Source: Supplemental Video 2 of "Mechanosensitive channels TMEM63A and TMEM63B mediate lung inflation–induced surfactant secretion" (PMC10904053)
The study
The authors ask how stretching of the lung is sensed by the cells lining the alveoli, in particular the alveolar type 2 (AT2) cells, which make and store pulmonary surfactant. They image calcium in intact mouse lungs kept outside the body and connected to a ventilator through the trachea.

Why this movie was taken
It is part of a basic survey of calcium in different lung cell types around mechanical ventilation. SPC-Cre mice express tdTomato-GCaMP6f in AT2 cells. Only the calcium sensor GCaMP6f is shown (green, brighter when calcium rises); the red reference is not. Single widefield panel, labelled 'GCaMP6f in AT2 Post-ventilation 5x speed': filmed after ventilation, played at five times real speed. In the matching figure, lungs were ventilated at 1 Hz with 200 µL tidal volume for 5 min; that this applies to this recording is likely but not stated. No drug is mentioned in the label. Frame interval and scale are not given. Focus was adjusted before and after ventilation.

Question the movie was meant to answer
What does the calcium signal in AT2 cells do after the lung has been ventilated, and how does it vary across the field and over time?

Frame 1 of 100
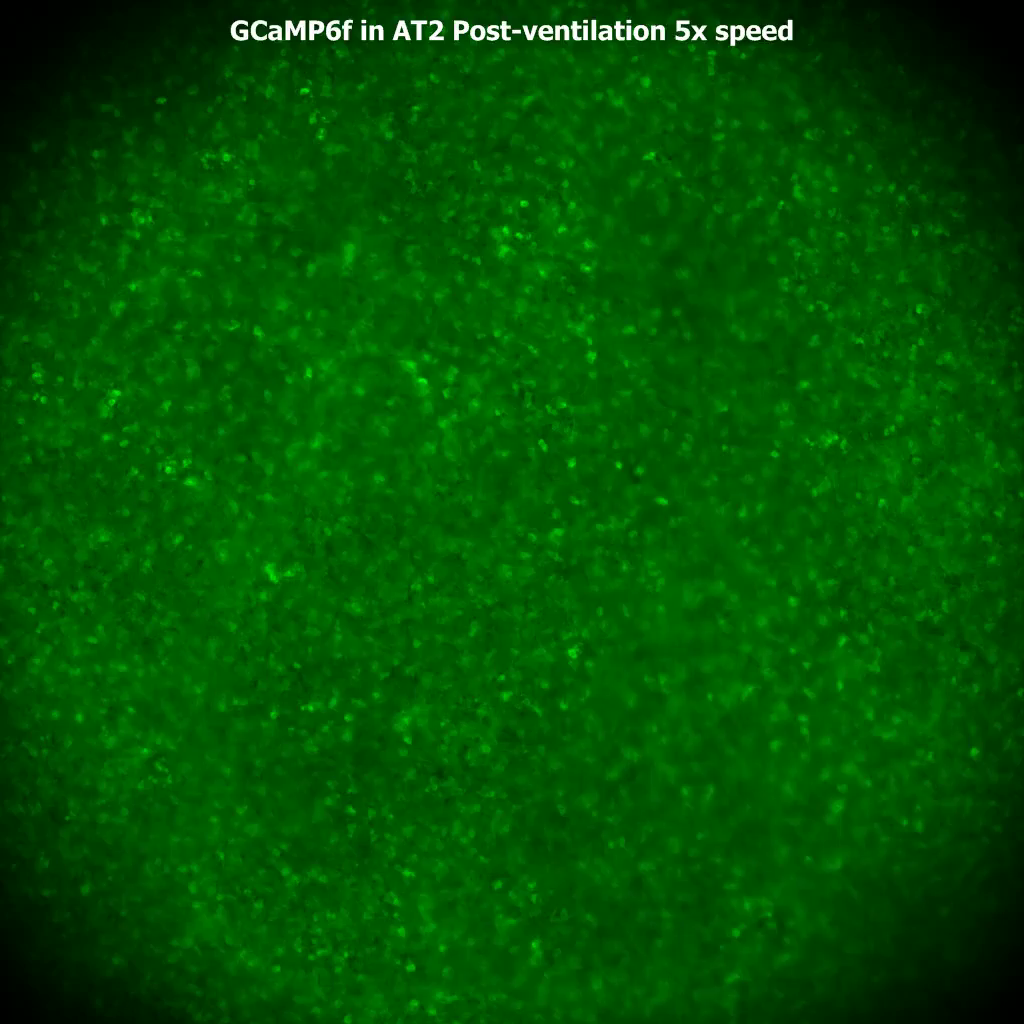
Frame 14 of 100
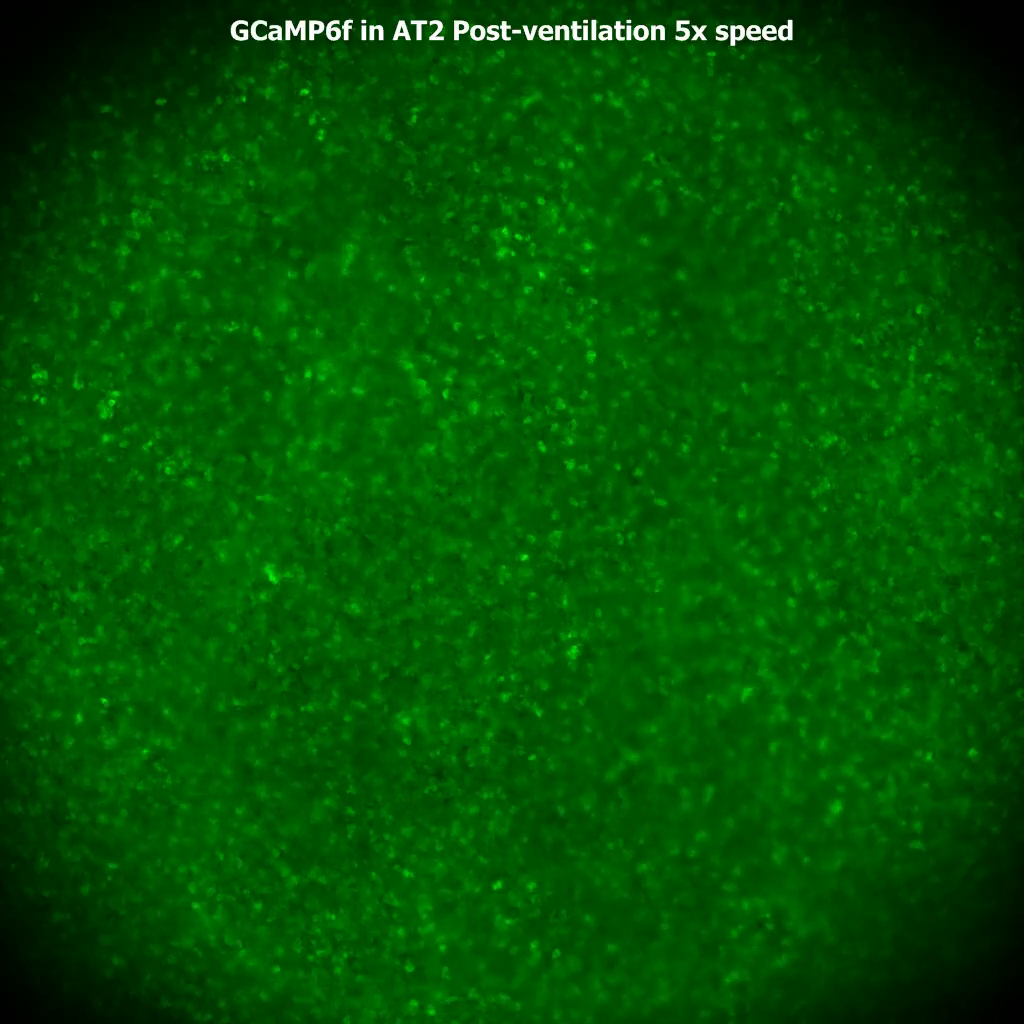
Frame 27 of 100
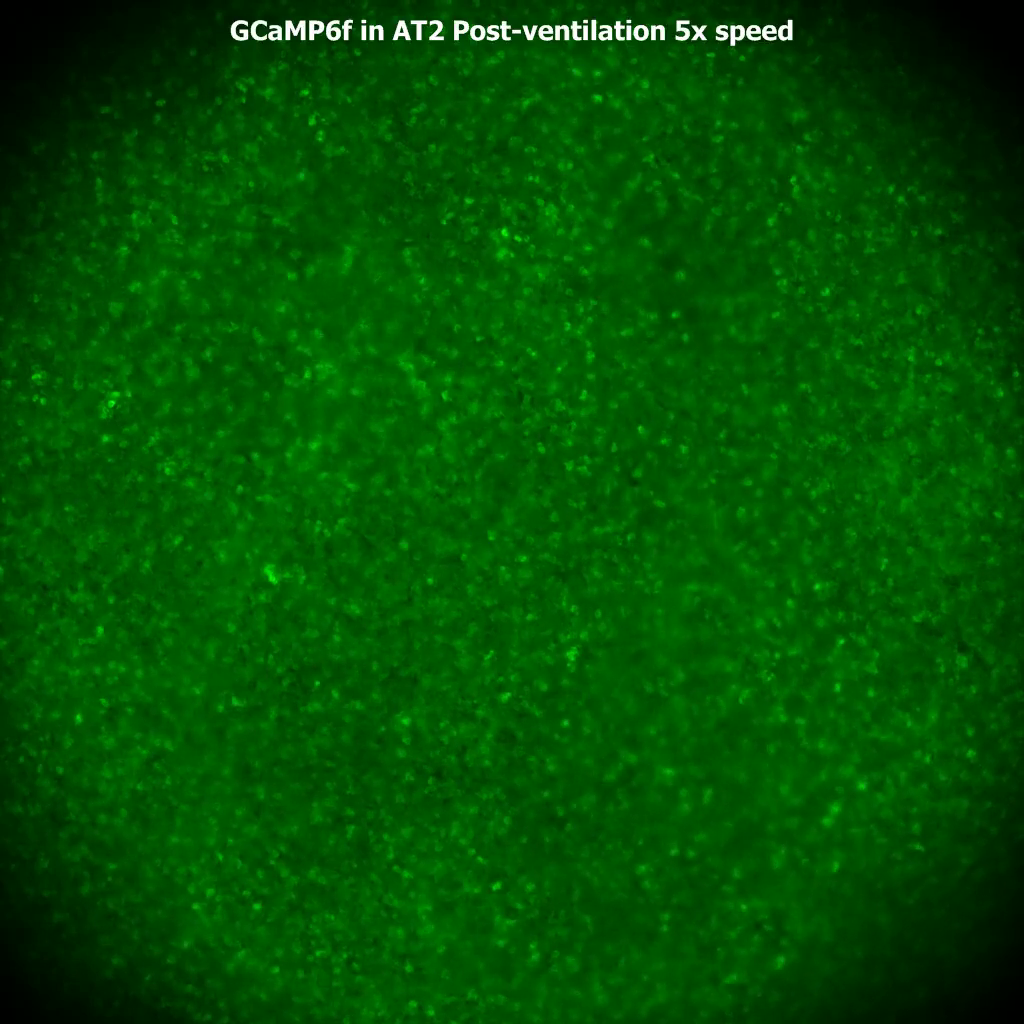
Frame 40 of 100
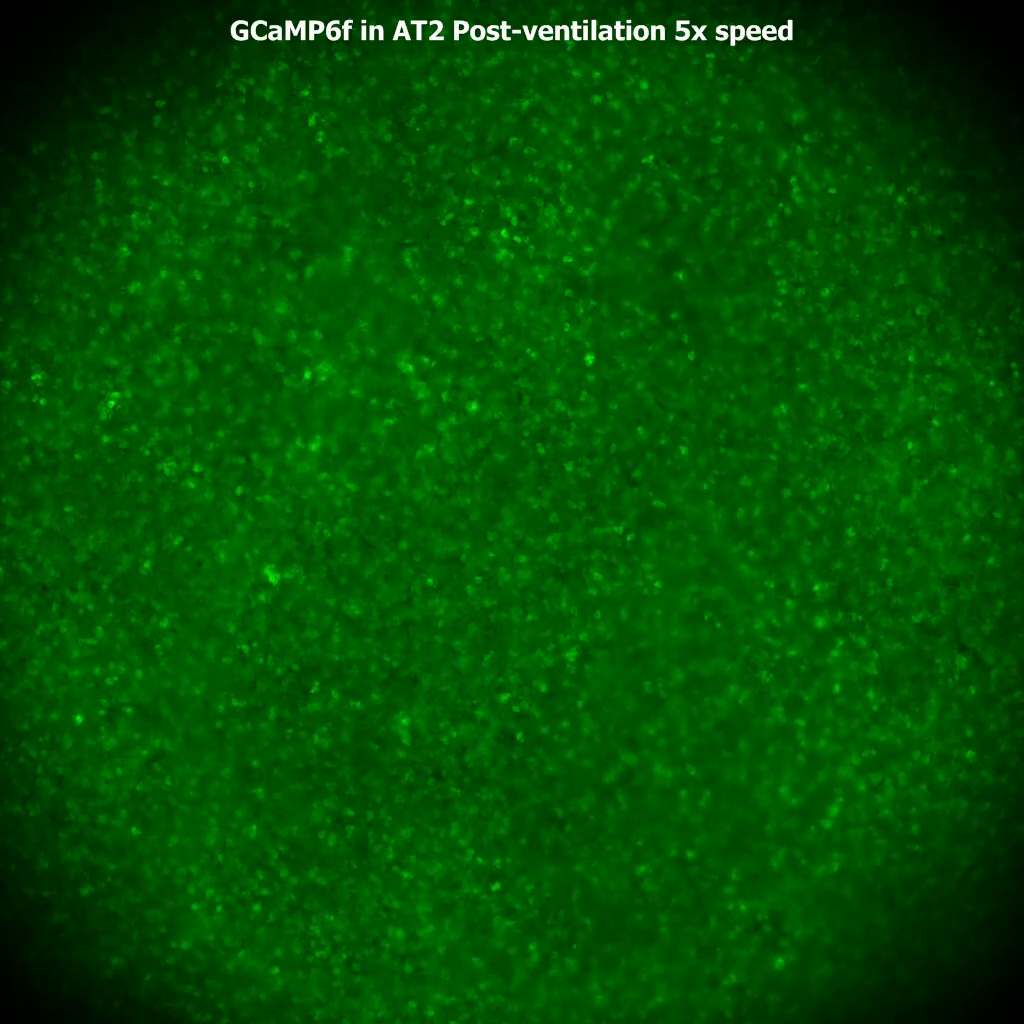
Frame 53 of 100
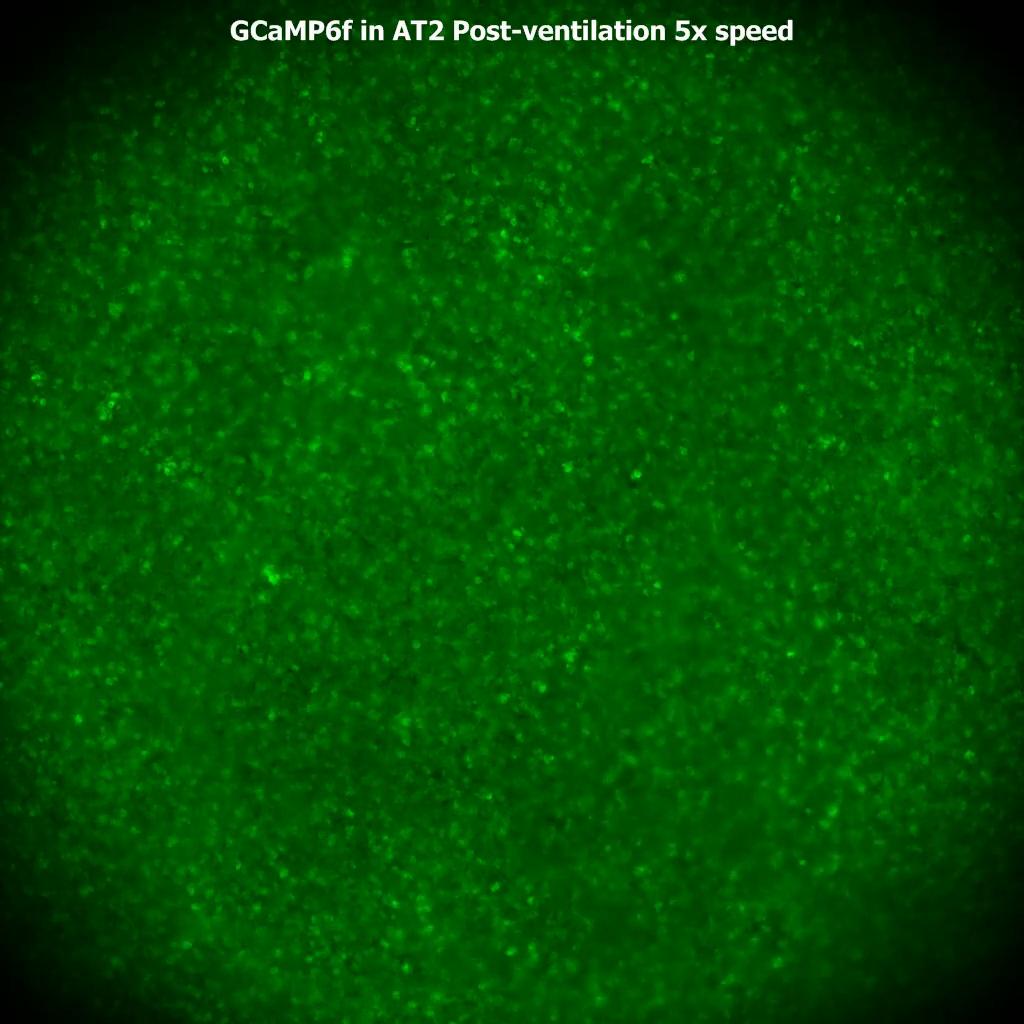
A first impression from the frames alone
Repeat firing is about as common as chance predicts, so active cells may not be a special subset. My earlier measurements gave 187 strong responders among about 1,370 spots, 11 of them with two strong rises, so about 198 rises in all. If every spot fired independently at the same rate (mean about 0.145 rises per spot), a Poisson calculation predicts about 184 responders and about 13 that fire at least twice. The observed numbers are close. Inference: most AT2 cells may be able to fire, and the visible minority may be whichever cells fired in this short window. This weakens my earlier suggestion that repeaters are more excitable. Long signals hide early second rises and lower the chance expectation, so a mild excess of repeaters remains possible, and groups such as the one on the right could still be exceptions.

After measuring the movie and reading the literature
Repeat firing cannot reveal a special cell group
In one short clip of a ventilated mouse lung, 11 of 218 strongly flashing spots flashed twice, which matches a simple chance calculation but also fits a special minority of cells that rest after firing, so the count cannot show whether most cells are able to fire.

AT2 cells answer lung inflation with ATP-dependent calcium transients, and only some are seen to fire. The first reader found cells firing twice about as often as random firing predicts, and inferred that most AT2 cells may be able to fire. Three tests that this needs could not be run: a longer recording, a tdTomato mask of real cells, and a separate measure of recovery after a spike.

The arithmetic replicates. After correcting a non-rigid drift, 207 of 2,152 spots fired once and 11 twice at a 25% rise; plain Poisson predicts 11.4 repeaters. The strong events are not drift: the pre-ventilation movie with this drift injected gives 2-7 of 2,004 spots.

The inference does not follow. First, the active share depends on the threshold, from 5% of spots at a 30% rise to 68% at 6%, and small rises are unsafe because inverted traces give 61% at 6%. Second, plain Poisson is the wrong null: transients last about 20 frames of 100 and re-arming takes about 17. Counting only time at risk, 7.3 repeaters are expected against 11, an excess that a homogeneous simulation reaches in 15.5% of runs. Third, power is low. With full recovery after a spike, a subset of 30% or less is disfavoured; with recovery free, responsive fractions from 12% to 100% fit within 1.3 log units. Simulated populations with all, half or one fifth responsive give 12, 12 and 11 repeaters.

Other measurements point both ways. Firing rises with resting contrast and varies across the field, so rates look unequal, though optics could cause it. At the 10% threshold the fits favour equal cells and no subset, which supports the reader if those small rises are cell events.

The match did not recur in 2 of 2 other movies: Video 12 gave 6 repeaters against 0.8, Video 3 gave 22 against 8.4. Reporter or cell type differs, so this proves no AT2 subset.

Supplemental Figure 2A already shows roughly five-minute traces in which some AT2 cells fire once or twice and others about ten times or more, from ten chosen cells. Figure 2A gives about 40% and 47% spiking at 200 and 500 µL. I found no chance test there. Random spiking with refractory periods and large cell differences is known in HEK293 cells, and distinct ATP-response states in MCF10A cells.

Seen: the counts. Untested: why a cell fires once, twice or not at all. What remains is one coincidence at one threshold in one movie.

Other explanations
1. Most or all AT2 cells can fire at equal rates (the reader's view). For: plain Poisson match at T=25 (11 v 11.4); T=10 fits favour f=1.0 and no frailty; 47-68% of spots show a rise at T=10-6 against at most 0.4% in the drift-injected control. Against: corrected excess 1.1-1.5x (not significant at T=25); rate depends on contrast and position; inverted traces also give many small rises; the source paper reports about 40% and 47% spiking with a tdTomato denominator. About 20%.
2. Graded rates, biological or from detectability (depth, sensor level). For: contrast and position effects; excess rises with threshold; frailty CV up to 0.75 within 4 log units at T=15-25. Against: best gain over equal rates is 1 log unit; T=10 favours none; the threshold trend rests on 5-28 repeaters. About 50%.
3. Sharp responsive subset with relative refractoriness. For: equal likelihood at T=20-25 when r is free; the paper's long traces show the same cells firing many times. Against: needs r of about 0.06-0.7, never measured; T=10 full-recovery fit rejects f of 0.6 or less; paper traces were chosen. About 25%.
4. Drift, codec or registration artefact. For: the movie drifts and is compressed; focus drift untested. Against: injected drift gives 2-7 events per 2,004 spots. Below 3% for strong rises; not excluded for small ones.

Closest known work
Nearest on the lung: PMC10904053 (source, opened). Same cells and stimulus; shows individual AT2 cells firing repeatedly and the fraction spiking; no chance test.
Nearest on the statistics: PMC12373179 (opened). HEK293 spikes as spike duration plus refractory period plus random wait, with large differences in mean interval between cells; the frame that makes a plain Poisson count inadequate. Different cell and stimulus.
PMC5646906 (opened): HEK293T under carbachol, cells range from one onset spike to regular firing; compares inhomogeneous Poisson, gamma and inverse Gaussian intervals.
PMC5199124 (opened): MCF10A response to 10 µM ATP clusters into three cell states; against an equal-cells reading, but cultured cells.
PMC10754692 (abstract only): cumulative refractoriness.
Left as new: only the count of repeats against chance in 1 AT2 movie, which decides nothing. No such count for AT2 cells was found in 8 searches of open PMC papers.

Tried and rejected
Rigid registration: left about 2 px residual in one tile, replaced. Inverted traces as a false-positive null: not usable because real decays look like rises, but the high yield (61% at T=6) still warns that small rises are unsafe; drift injected into the pre-ventilation movie used instead. Plain Poisson: rejected as the null because the median dead time is 17-19 frames. Fixed-r mixture fit: narrows f only by assuming full recovery. The 2.6- to 8-fold repeater excess over plain Poisson in Videos 3 and 12 as proof of an AT2 subset: rejected, because spot lists probably contain non-reporter spots or AT1 cells; it shows only that the count can detect an excess.

